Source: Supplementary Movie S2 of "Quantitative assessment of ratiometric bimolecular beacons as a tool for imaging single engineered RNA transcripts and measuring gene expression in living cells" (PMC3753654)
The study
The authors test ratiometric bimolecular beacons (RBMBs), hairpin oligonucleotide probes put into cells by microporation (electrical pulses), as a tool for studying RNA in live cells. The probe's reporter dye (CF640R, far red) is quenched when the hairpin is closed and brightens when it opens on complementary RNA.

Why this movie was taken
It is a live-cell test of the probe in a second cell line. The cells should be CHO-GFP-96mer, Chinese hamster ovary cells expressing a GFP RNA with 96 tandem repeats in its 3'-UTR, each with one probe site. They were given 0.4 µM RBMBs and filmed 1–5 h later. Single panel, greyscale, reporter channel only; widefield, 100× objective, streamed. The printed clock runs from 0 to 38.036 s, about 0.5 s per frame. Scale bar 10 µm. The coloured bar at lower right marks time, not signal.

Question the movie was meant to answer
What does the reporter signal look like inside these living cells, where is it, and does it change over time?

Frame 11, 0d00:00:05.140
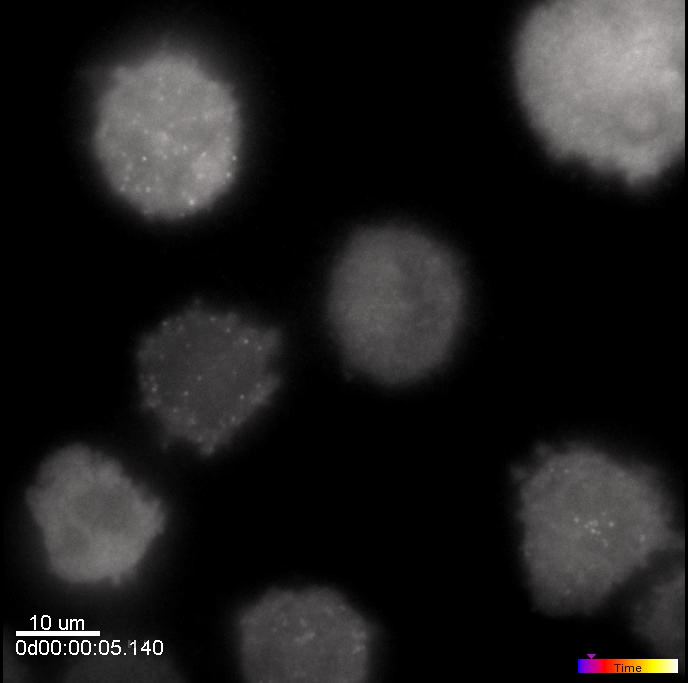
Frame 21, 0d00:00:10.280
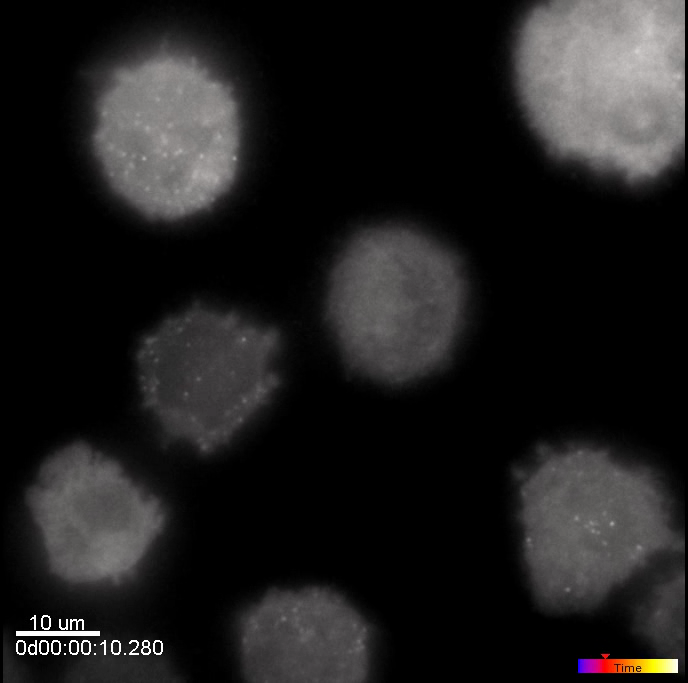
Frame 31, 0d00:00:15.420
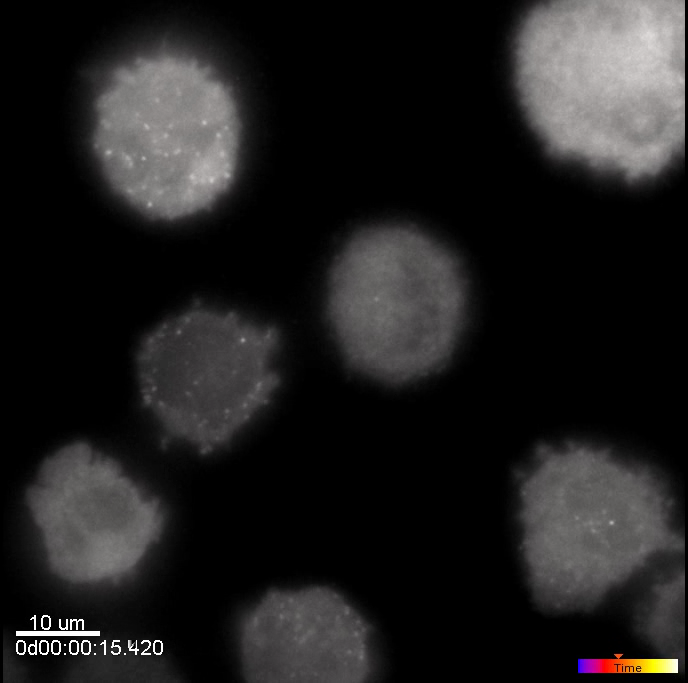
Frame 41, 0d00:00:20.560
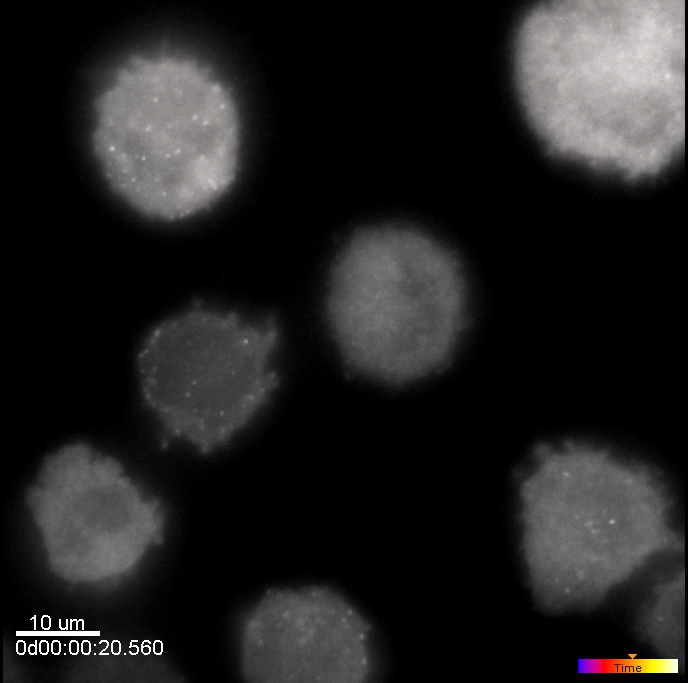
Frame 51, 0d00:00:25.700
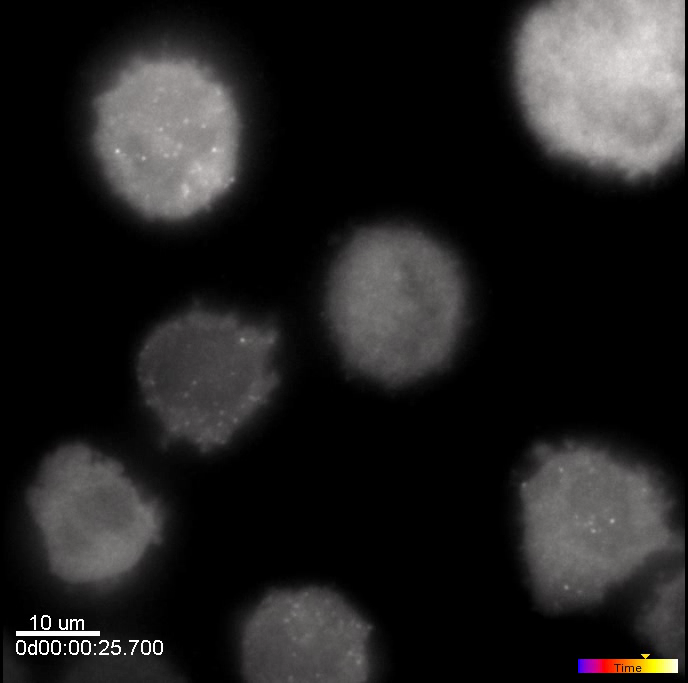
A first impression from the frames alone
Reporter haze rises in every cell except one, without a matching gain in bright puncta. Seen: from about 5 s the diffuse reporter signal rises steadily, by about 18-38% according to the earlier notes, in every cell but the lower-left one, which starts at similar brightness and stays flat. The rise slows toward the end. Bright puncta come and go but do not increase with it. Established: a closed RBMB is quenched, so signal can rise if hairpins open or if the quencher is lost. Inference: probe has been inside for at least an hour, so a rise during seconds of illumination suggests that light destroys or weakens the quencher more than it suggests new hybridisation. The flat cell may hold mostly probe that is already open or degraded, or its dequenching may be balanced by bleaching. Haze would then partly report light dose, which matters for any quantitative use of the probe. One flat cell argues against a simple global change of display scale.

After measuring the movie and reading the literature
Diffuse RNA-probe glow rises during filming
During 38 seconds of filming, the diffuse glow of a probe that should stay dark until it binds RNA rose by roughly a fifth to two fifths in 7 of 8 measured hamster cells; loss of quenching under the lamp is the likeliest cause but was not tested.

The tests that would settle the cause (dark gaps, light-dose series, quencher-free probe, reference-dye channel) are not in these files. What follows is a measured rise with an inferred cause.

An RBMB should be dark until RNA opens it, so diffuse light is the floor under the RNA spots. In the CHO movie that floor climbs in 7 of 8 measured cells, by 18-39% in six and about a quarter in a dim edge cell, far above noise. Integrated light rises too and cells do not spread. The lower-left cell ends at 0.98, but it mixes rising and falling patches, and a dim corner object beside it also fails to rise, so the exception may be regional. Spot contrast ends no higher in 5 of 6 cells. Against this, detections in the bright top-right cell go from 9 to 27 and end at 21; 'no gain in puncta' therefore holds for most cells, not all.

The rise repeats in 1 of 2 other movies. In HT1080 cells integrated haze rises then falls in 3 of 3 cell groups, while spot contrast falls to about half in 4 of 4 regions; one left-edge object is flat. In 2 of 2 HT1080 cells compared, cytoplasm rises more than the nuclear-looking area. In CHO the nuclear comparison is mixed. The third movie, probably with pre-hybridised probe, shows no rise but is dominated by background fading.

Loss of quenching under the lamp, with bleaching in competition, accounts best for this, about 55%. It fits 9 of 9 HT1080 regions closely, with free pool sizes. Against a simple one-step version: the CHO rise is delayed by 1-3 s, the CHO fit cannot separate rates, and HT1080 spots stay level for about 10 s before fading. New hybridisation is unlikely because colocalisation is already 65-70% at 30 min and the rise does not follow spot density. Vesicle release, reference-dye bleaching and local focus remain open.

The source paper, in the passages read and Figs 1, 2, 5, 7 and 8, does not report haze during illumination. The nearest paper, PMC3893274, reports spot bleaching over 42 s with this probe. The haze course in these two movies is what remains new; brightening when quenching fails is ordinary photochemistry. Practically, later frames of such movies may overstate unbound background.

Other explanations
1. Hybridisation during filming, about 8%. Against: probe inside for 1-5 h and colocalisation already about 65-70% at 30 min; rise independent of spot density. For: detections rise in the top-right cell.
2. Lamp, gain or display drift as sole cause, about 6%. Against: +39% to -2% in one frame; HT1080 nucleus and cytoplasm diverge. For: rise correlates with x (Spearman 0.89, n = 7), though within-cell x slopes are mixed and mostly opposite. A static light-dose difference is not excluded and would fit the main explanation.
3. Focus or shape change, about 6%. Against: integrated signal rises, area does not grow. For: edge patches in cells do move and edge sharpness changes by up to about 10%.
4. Light-driven release from vesicles, about 13%. For: seen with fluorophore-PNA; HT1080 spots dim as haze rises. Against: the almost spot-free centre CHO cell rises most. Invisible quenched vesicular probe is not excluded.
5. Bleaching of the Alexa 750 reference dye as energy acceptor, about 8%. Untested; that channel was not filmed.
6. Nucleus-to-cytoplasm shift, about 4%. Against: totals rise and the bottom HT1080 nucleus gains 24%.

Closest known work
Nearest, passages opened: PMC3893274, same probe and microscope, 42 s/150-frame streaming. It reports bleaching of hybridised spots and says unbound RBMBs are efficiently quenched; passages returned do not mention rising haze. What is left as new: the measured haze rise in unfixed CHO and HT1080 cells and its rise-then-fall course in HT1080. Also opened in passages: PMC5766568, light raises diffuse signal of fluorophore-PNA by endosomal release over minutes, no quenched beacon; PMC5673673 and PMC5431543, false-positive beacon signal mainly nuclear, not light-driven; PMC6847002, PMC7702005, PMC12235510, PMC7643006, quenched probes, no passage returned reports quencher loss under imaging light. Abstract only: PMC2987815, light unbinds labelled molecules. Donor brightening after acceptor bleaching is established knowledge, not tested in a source here.

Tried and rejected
Drifting illumination gradient (within-cell slopes do not match). Focus or spreading. Rise tied to spot density (r = -0.10, n = 8). Separate CHO rates (degenerate fit). Third movie as a negative control: raw signals fall 2-3 fold in most regions and cell minus background goes 16.9 to 15.0, so no rise but weak. My earlier statement that the nucleus holds little convertible probe was dropped: the fit's dark pool there is not small.

